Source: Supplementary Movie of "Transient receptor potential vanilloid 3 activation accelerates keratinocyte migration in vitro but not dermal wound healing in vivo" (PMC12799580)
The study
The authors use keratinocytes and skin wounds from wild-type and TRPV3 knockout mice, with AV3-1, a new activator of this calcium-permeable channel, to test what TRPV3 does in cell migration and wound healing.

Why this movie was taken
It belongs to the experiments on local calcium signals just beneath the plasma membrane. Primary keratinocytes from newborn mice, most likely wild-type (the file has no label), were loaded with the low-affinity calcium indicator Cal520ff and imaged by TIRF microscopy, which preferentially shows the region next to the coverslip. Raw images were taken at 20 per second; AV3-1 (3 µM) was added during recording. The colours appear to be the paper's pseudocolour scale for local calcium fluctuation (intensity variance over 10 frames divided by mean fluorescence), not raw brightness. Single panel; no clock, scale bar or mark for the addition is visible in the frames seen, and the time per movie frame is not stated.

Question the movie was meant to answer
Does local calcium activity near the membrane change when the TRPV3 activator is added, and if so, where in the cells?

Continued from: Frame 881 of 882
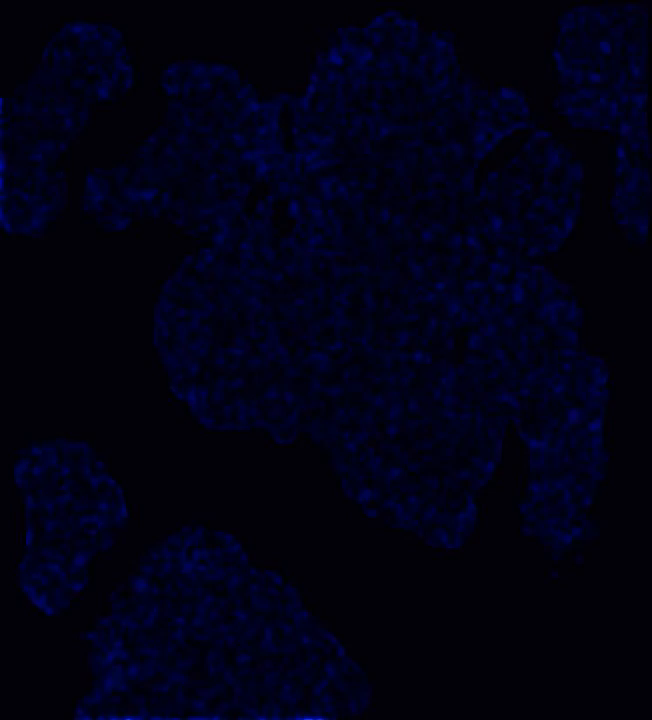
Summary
Keratinocytes keep cytosolic calcium low, so a brief channel opening or store release makes a steep local plume under the membrane, which buffers, pumps and diffusion clear. Here that activity is focal and intermittent. Time per frame is not stated; because the background noise is independent between frames two apart, the ten-image windows do not overlap at that spacing, and at 20 images per second the movie would span at least about 3.7 minutes.

One marginal site fires at frames 9-29. At frames 57-61 an interior spot, a second island's margin and a cleft in the large island's edge start in quick succession, opening a strong bout that lasts until about frame 141. Frames 163-277 are a lull in which the cleft is silent and mainly the second island's site flickers. At frame 279 the cleft restarts, and it then fires in trains of bursts with shorter silences almost to the end. At frame 621 a lower-island cell ignites at one corner as its edge bulges out; at 623 flicker covers most of its visible basal side, and the corner then fires until 851. Throughout, visible basal contact falls by about a tenth and gaps open, though some edges re-extend for a time.

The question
The movie answers this partly. Location is the clearer part: activity favours free edges, especially the cleft (61-139, then 279-879), the second island's margin (59-329, with rare flickers later) and the lower island's corner (621-851), with fewer interior events. There is no general flicker across the cells, although a steady rise would not show. The change over time is not a simple increase. The cleft's largest bursts include those at 61-139, activity is low at 163-277, and it is more continuous but mostly weaker after 279, with another busy period near 641-680. The joint start at 57-61 and the restart at 279 are each possible responses to AV3-1, but either could be spontaneous or mechanical, and no recording gap or abrupt margin change marks an addition. Without the addition time, a vehicle control and knockout cells, the movie cannot attribute any change to AV3-1 or TRPV3.

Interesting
1. Some late events coincide with moving edges: the lower island's corner bulges at 621, and the upper margin pushes out a transient dome at 661-669, then flickers as the lobe re-extends at 749-803. Calcium could promote protrusion, protrusion could open Piezo1, or cytoplasm entering the TIRF layer could inflate the variance. I am sure of the movement, not of its cause. A calcium-insensitive dye imaged together with Cal520ff would separate these. The early cleft bursts show no such margin shift.

2. The cleft hotspot lies where a slit opens by frame 881. Calcium-driven contraction could pull the cells apart, or tension could open Piezo1, whose flickers gather at traction hotspots in other cell types (PMC6685976). The association rests on one site. Traction imaging with Piezo1-deficient keratinocytes or myosin inhibition would test it.

3. Contact loss is gradual from the start: a tiny isolated patch shrinks away by 393, the lowest island's margin recedes and the right lobe's tip frays late. This could be retraction, lifting out of the TIRF layer, or fluorescence falling below the map's mask. Its steady course gives no sign of an AV3-1 effect. A membrane marker with TIRF and widefield imaging, with and without AV3-1, would tell.

